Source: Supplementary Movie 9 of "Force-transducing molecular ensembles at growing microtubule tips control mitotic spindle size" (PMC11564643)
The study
The authors use optical traps, purified proteins, simulations and living cells to ask how the microtubule tip tracker EB and the minus-end directed motor HSET contribute to the forces in the spindle.

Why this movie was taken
It is part of the live-cell test. Human π-EB1 H1299 cells carry an EB1 that blue light inactivates. They also express two engineered proteins: EB1ΔC-mApple-FRB (red; EB1 without its C-terminal partner-binding domain) and FKBP-mGFP-HSETΔN (green; HSET without its N-terminal tail). Rapamycin links FRB to FKBP, joining the two. This mitotic cell was treated with rapamycin (100 nM in the methods) and exposed to blue light; a companion movie shows a cell without rapamycin. Per the methods, cells were held in metaphase with MG132, imaged by spinning-disk confocal as z-stacks, with the first time point before blue light and the rest during it. Single panel, red and green overlaid. Printed clock 00:00 to 23:38 min; scale bar 10 µm.

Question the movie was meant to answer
In a rapamycin-treated cell, what happens to the spindle, including its pole-to-pole length, over time under blue light?

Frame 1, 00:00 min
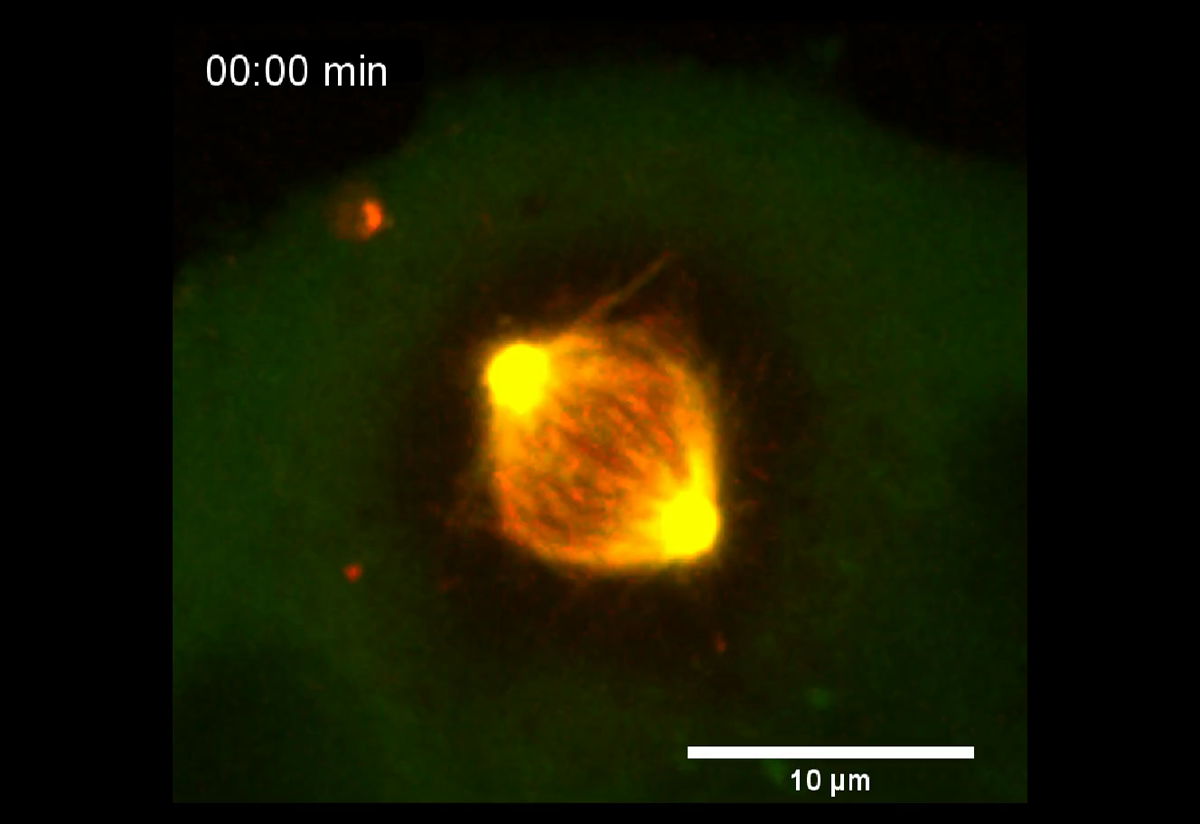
This is a human metaphase spindle, a bipolar microtubule array with minus ends focused at two poles and plus ends growing toward the chromosomes (unlabelled here) and the cortex. Its length reflects a balance of forces. In other work, Eg5 slides antiparallel microtubules apart, while HSET, a minus-end directed kinesin-14, crosslinks and slides them through its motor and tail. HSET is often described as pulling poles inward, but in RPE-1 cells its loss shortens metaphase spindles slightly (PMC9393730), so its net effect can also be outward. EB1 tracks growing plus ends and recruits partners through its C-terminus.

Here HSETΔN has lost its tail, so its motor lacks that second microtubule grip. Rapamycin should restore one by joining it to EB1ΔC, which still binds microtubules but cannot recruit EB1's usual partners. Blue light will then inactivate π-EB1, testing how the spindle behaves when this artificial EB–HSET link remains.

Before light, the spindle is bipolar and barrel-shaped, with poles about 7.7 µm apart in this view. Both proteins crowd the poles, but they do so in the companion cell without rapamycin too, so that alone does not show linkage. HSETΔN along the fibres is more telling: it stands out from the cytoplasm more clearly here than in the companion, as expected if EB1ΔC recruits it. EB1ΔC forms short streaks in the central spindle and many specks around it, probably growing ends. A long astral bundle extends outward near one pole. MG132 should prevent anaphase, so later length changes would reflect altered force balance or microtubule dynamics.

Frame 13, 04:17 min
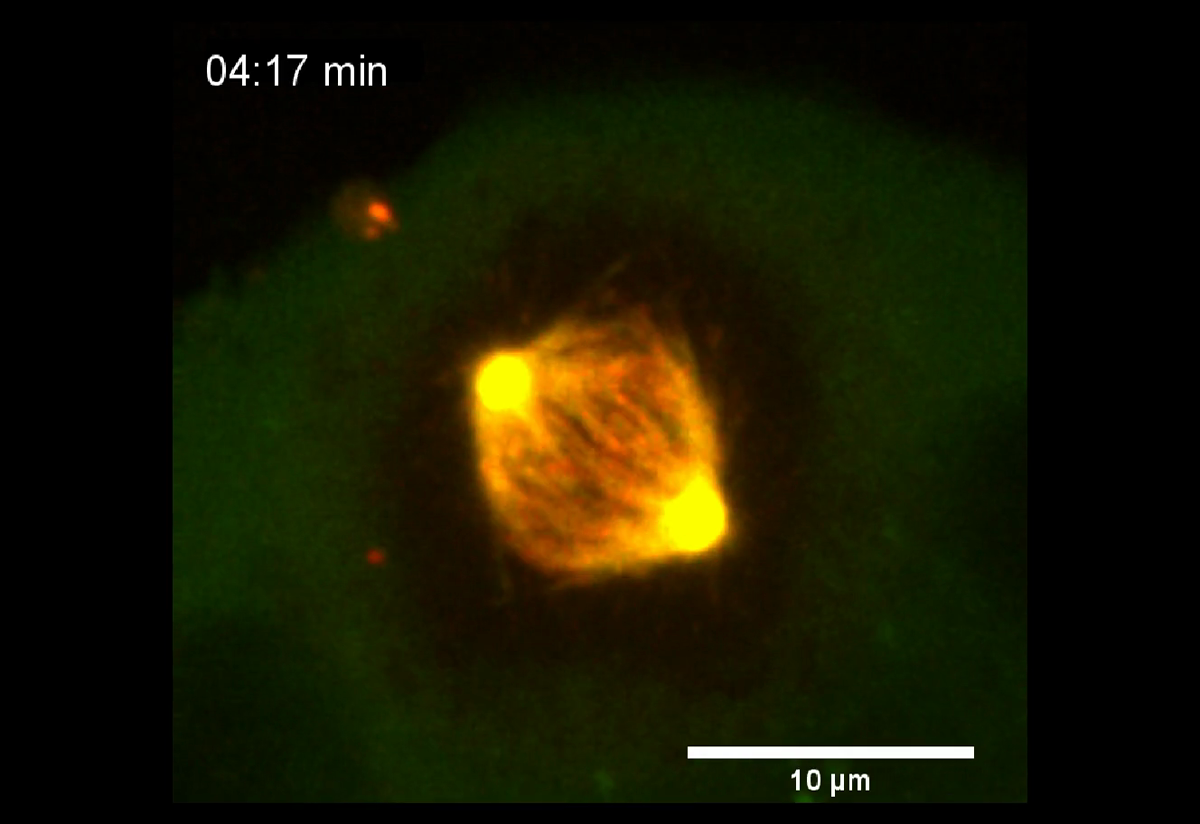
Two rounds into blue light, the spindle has not shortened: its poles are about 8.0 µm apart at 02:08 and 8.1 now, against 7.7 before light. This is a slight lengthening, small enough for a change in tilt to cause. The companion cell without rapamycin behaves very differently, falling from about 8.4 to 6.5 µm by 02:39 of its own clock. Something therefore still supports pole separation here while π-EB1 should be inactivated, and the HSETΔN–EB1ΔC link is the obvious candidate, although these are two single cells. Both poles stay focused and rich in both proteins. The pole-to-pole axis has turned by about 5°, perhaps through uneven cortical pull on astral microtubules, though whole-cell movement could contribute.

The astral array looks weaker. The brighter EB1ΔC specks around the spindle drop by more than half by 02:08, while EB1ΔC in the spindle dims by only about 5%, so bleaching alone does not explain it. Fewer growing astral ends would fit the loss of π-EB1 and its partners. The long bundle fades and looks shorter by 04:17. Within the spindle, the separate EB1ΔC streaks give way to fibres on which HSETΔN and EB1ΔC overlap more closely, and most of this change is present at 02:08. That is consistent with linked complexes on the microtubules, or with loss of EB1ΔC from growing ends.

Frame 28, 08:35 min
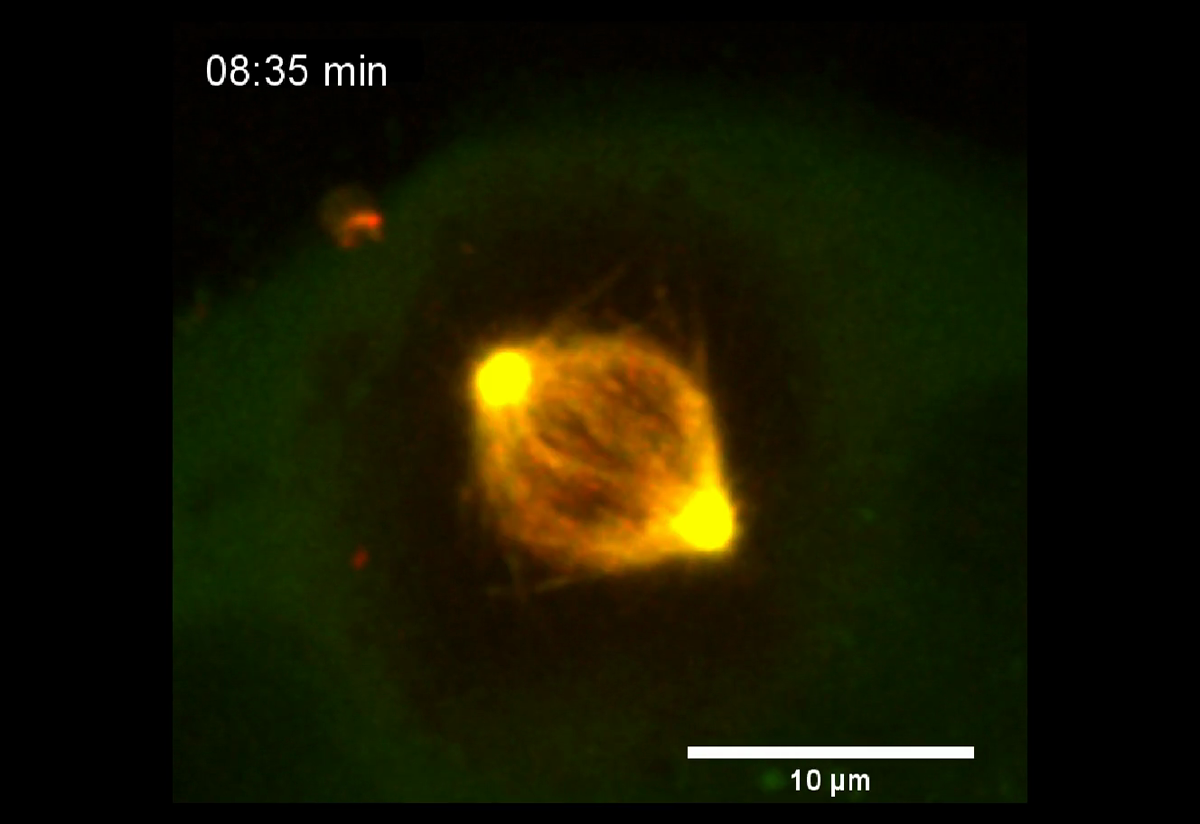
The spindle is lengthening, with outward force slightly exceeding inward force. Its poles are about 8.4 µm apart at 06:26 and 8.6 now, continuing a rise through every time point from 7.7 before light. The body narrows as it lengthens, its equator shrinking from about 9.1 µm at 04:17 to 8.4, and it becomes more lemon-shaped. Tilt would change the apparent length without narrowing the equator, so the microtubule array itself is probably changing shape. One guess is that Eg5-driven sliding has gained the upper hand. Another is that the HSETΔN–EB1ΔC link itself helps push the poles apart, and altered microtubule growth is also possible. Over a similar period of light, the companion cell without rapamycin has shrunk to about 4.5 µm.

Both poles remain focused and rich in both proteins, so minus-end organization survives. The weaker fibre signal at the centre at least partly reflects bleaching, because the cytoplasm dims too.

Thin fibres again extend beyond the spindle, some crossing near its flank, so astral bundles are not lastingly lost. The EB1ΔC specks stay sparse, however, so fewer astral ends may be growing. The axis tipped about 4° further by 06:26 and is now back at its 04:17 angle, about 5° from where it started.

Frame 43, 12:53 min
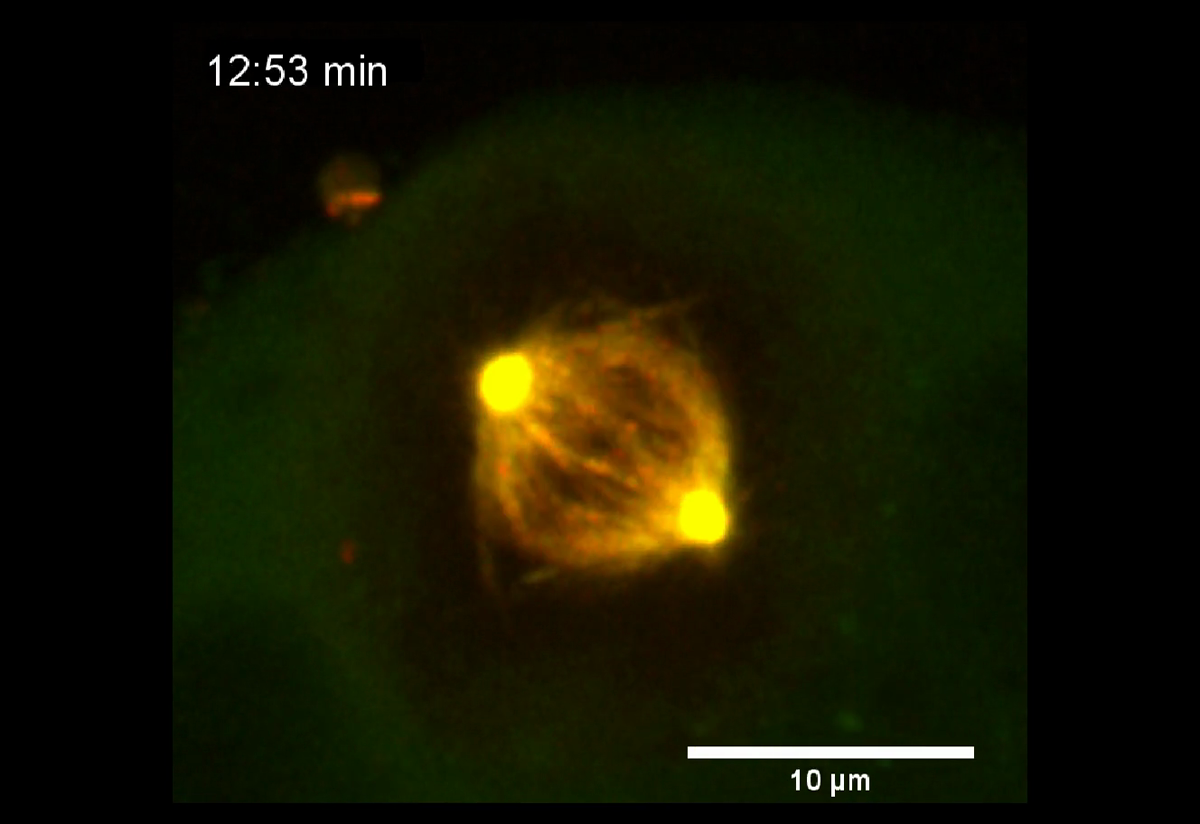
The spindle stops lengthening and partly relaxes. Its poles are about 8.4 µm apart at 10:44 and 8.3 now, down from 8.6, so the elongation up to 08:35 was a limited excursion, not the start of sustained growth. Inward and outward forces are back near balance at a length still slightly above the start, after several rounds of light. This fits a HSETΔN–EB1ΔC link that helps keep the poles apart, or organizes the array so that Eg5 can, though this cell alone cannot show either.

The narrowing has partly reversed: the equator widens from about 8.4 to 8.7 µm, and fibres that ran nearly straight into the second pole now bow outward. The spindle thus grows wider as it grows shorter, the reverse of the previous interval, which points to a change of shape more than to tilt. Bowing as the poles draw closer could mean the fibres are bearing compression, but remodelling could produce the same outline.

Distinct bundles carrying both proteins now run from the poles through the centre, arguing against lasting loss of internal microtubules. Outside, fibres on opposite flanks change length and angle between time points, so peripheral microtubules are still turning over or being moved. Both poles remain focused; their slightly smaller bright areas could reflect bleaching.

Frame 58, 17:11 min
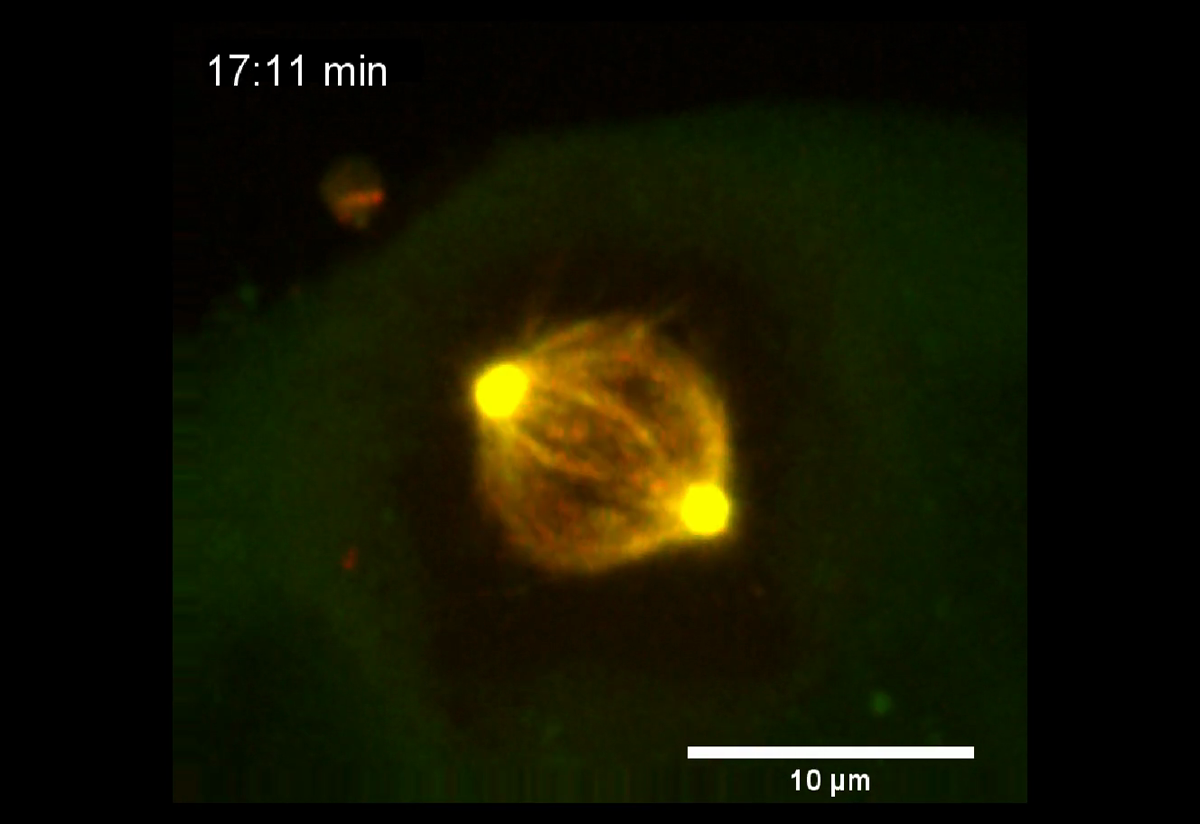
The spindle holds its length: its poles are about 8.3 µm apart at 15:02 and 8.2 now, against 8.3 before, within measurement error. After about a quarter hour of light, inward and outward forces remain near balance, with no sign of collapse or sustained elongation. The companion cell without rapamycin lost nearly half its length within 8 min, so the steady length here fits a HSETΔN–EB1ΔC link that replaces outward support lost with π-EB1. The movie does not show force direction, and Eg5, residual native HSET and other crosslinkers could contribute.

The fibres inside keep remodelling. Two prominent bundles cross the centre at 15:02, and by 17:11 they look more curved and splay from the first pole. One flank runs almost straight into the second pole at 15:02, then bows out again with little change in length, so my earlier link between bowing and compression now looks weaker; local fibre turnover explains it as well.

The fibre projecting from one flank persists at 15:02 but is much fainter and shorter by 17:11, while those beyond the opposite flank have almost vanished, probably through depolymerization or movement out of focus. A faint fibre also points outward beside the first pole, so the periphery is not bare. Both poles stay compact and rich in both proteins.

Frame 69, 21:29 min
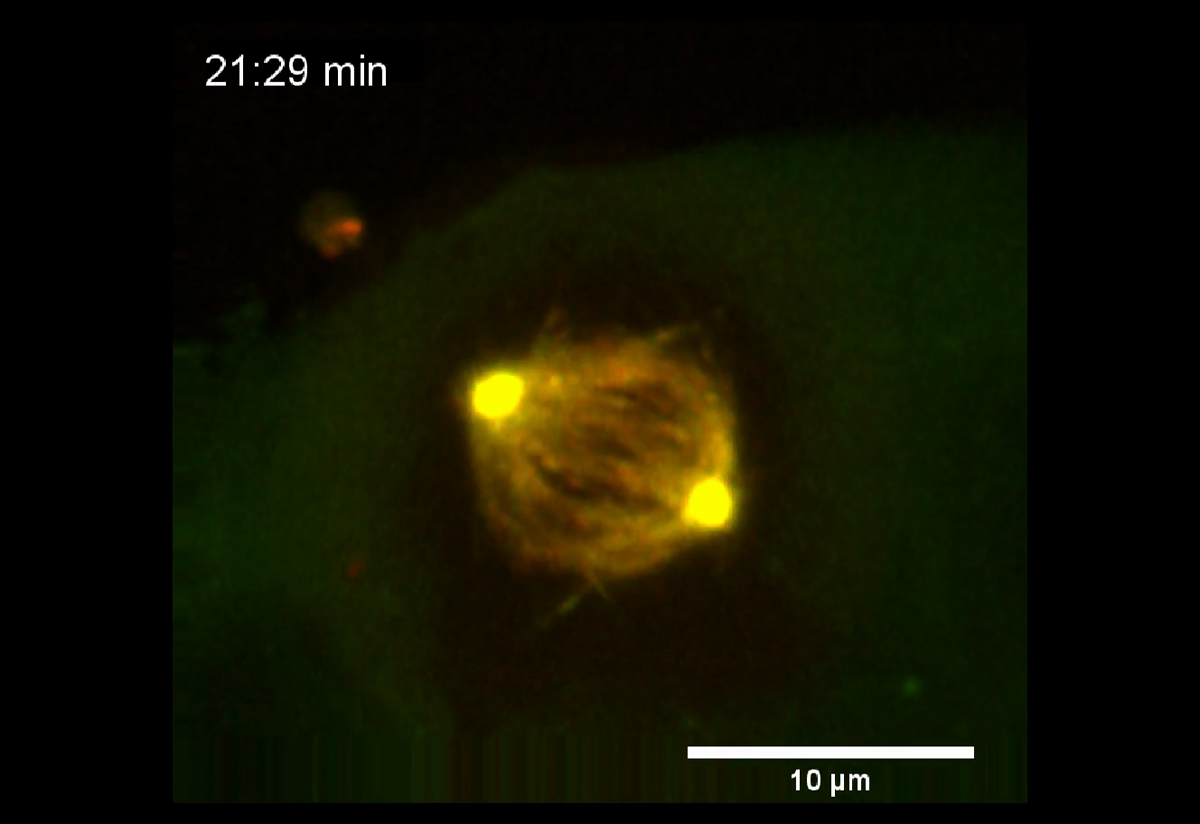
The spindle still holds its length after more than 20 minutes: its poles are about 8.2 µm apart at 19:20 and 8.3 µm now, unchanged within error. Inward and outward forces therefore remain near balance. A HSETΔN–EB1ΔC link that supports pole separation or array organization would do this, although one cell cannot exclude other crosslinkers. The axis turns about another 3° after holding steady between 15:02 and 19:20.

Inside, the two curved bundles seen at 17:11 give way by 19:20 to many finer fibres separated by dark gaps. By 21:29 the fibres next to the first pole look more diffuse and the body blunter, so the array is being rebuilt while pole spacing stays fixed. Both poles remain focused, and their slightly smaller bright areas could reflect bleaching.

Beyond the flank where fibres had nearly vanished, one reappears faintly at 19:20 and is clear now, so that loss was temporary. It carries both proteins but has less than half the spindle body's EB1ΔC signal relative to HSETΔN. Bleaching would lower EB1ΔC in both places, so it does not explain the difference. Some motor may bind there without EB1ΔC, though movement between channel exposures could contribute.

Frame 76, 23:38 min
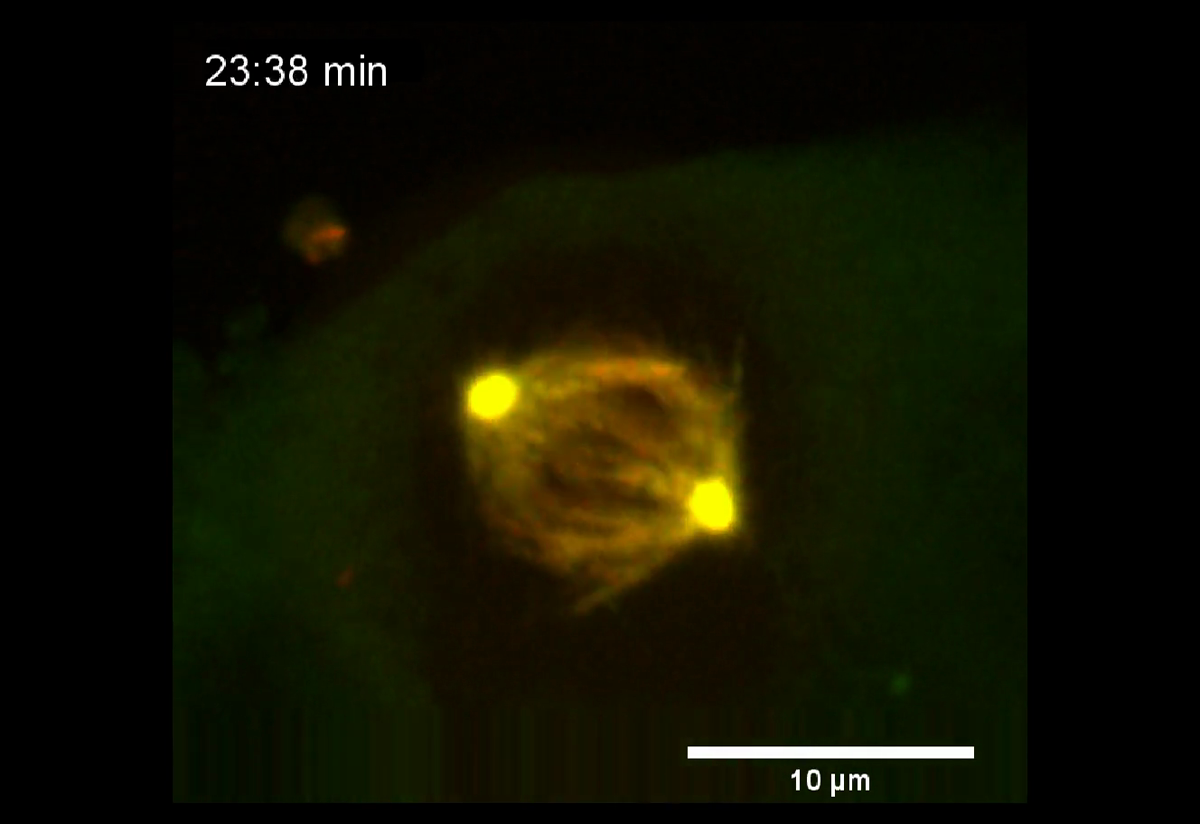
The spindle ends the movie bipolar and no shorter than it began, so more than 20 minutes of light have neither collapsed it nor driven sustained elongation. Its poles are about 8.6 µm apart, against 8.3 at the last time point, 7.7 before light and 8.0–8.6 during it. It narrows again as it lengthens, the equator going from about 9.0 to 8.5 µm, much as at 08:35, so it probably fluctuates between a longer, slimmer and a shorter, broader shape. A net lengthening is possible but uncertain: the outer edges of the poles are only about 0.2 µm further apart than before light, because the pole signals have shrunk as they dimmed. Next to the companion cell without rapamycin, which shortened to about 4.5 µm within 8 min, this fits the HSETΔN–EB1ΔC link preserving length without π-EB1, by outward force or by organizing the array.

The microtubules keep rearranging between the poles. A dense bundle now arches along one flank beside a wider dark gap, while the short fibres outside that flank have gone. On the opposite flank, a straight fibre runs from the second pole past the spindle body, and another points outward near that pole. The straight fibre carries both proteins, though still with relatively more HSETΔN than the body, so peripheral fibres are probably not bound by the motor alone.

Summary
This metaphase spindle sets its length through opposing forces: antiparallel sliding, probably by Eg5, and cortical pull on astral microtubules lengthen it, while kinesin-14 crosslinks can act in either direction. Rapamycin should join the HSETΔN motor to EB1ΔC, so the complex can grip microtubules after blue light inactivates π-EB1.

Before light (00:00) both proteins crowd two poles 7.7 µm apart, with EB1ΔC streaks between them and specks around them. Under light the spindle stays bipolar. It lengthens step by step to 8.6 µm at 08:35, settles to 8.2–8.3 from 12:53 to 21:29, and reaches 8.6 at 23:38. Its fibres meanwhile rearrange, and astral fibres come and go.

The companion cell without rapamycin shortens from about 8.4 to 4.5 µm in 8 min of light. Other work also reports that π-EB1 inactivation shortens metaphase spindles, through lost cortical force on astral microtubules (Dema et al. 2022, cited in PMC9917429). Preserved length therefore suggests that the link supports outward force or microtubule organization. The study's supplementary legends point the same way: in its simulations, two asters fuse when HSET alone dominates but separate when most of it is in EB/HSET complexes.

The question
Under blue light this rapamycin-treated spindle keeps two focused poles and does not shorten. Between pole centres it gains up to 0.8 µm, about 11%, by 23:38, but between outer pole edges only about 0.2 µm, because the pole signals shrink as they dim. Most of the gain is present by 08:35 and part is lost again by 12:53, so progressive elongation is unlikely. The spindle narrows as it lengthens and widens as it shortens, which tilt alone would not do. The movie answers the descriptive question clearly: length is maintained (00:00, 08:35, 12:53, 23:38). With the companion it suggests that the HSETΔN–EB1ΔC link prevents shortening, but showing that needs many cells and pole positions measured in three dimensions.

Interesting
The spindle turns, its axis changing by about 14° between 00:00 and 23:38, with one brief reversal near 08:35. Losing π-EB1 could weaken cortical anchoring by astral microtubules. I am confident of the turn but not its cause, because two spots at the cell margin also turn by roughly 5° in the same direction. Cortical markers and unlit controls would separate spindle rotation from cell rotation.

EB1ΔC streaks in the central spindle at 00:00 begin to give way by 02:08, and by 08:35 smoother fibres carry both proteins. EB1ΔC specks around the spindle drop by more than half over the first step and stay sparse. Growing ends may become fewer, or EB1ΔC may move onto the lattice. Bleaching is too small at 02:08 to explain this, so I am fairly sure of the change. Fast imaging of growing ends with a far-red tubulin label would test it.

Fibres outside the spindle persist under light, some straight and several micrometres long (08:35, 23:38), changing between time points. They carry both proteins, with relatively more HSETΔN than the spindle body. Linked motors may bundle or stabilize astral microtubules without π-EB1. Compare tubulin-labelled cells with and without rapamycin, using motor-dead HSETΔN.

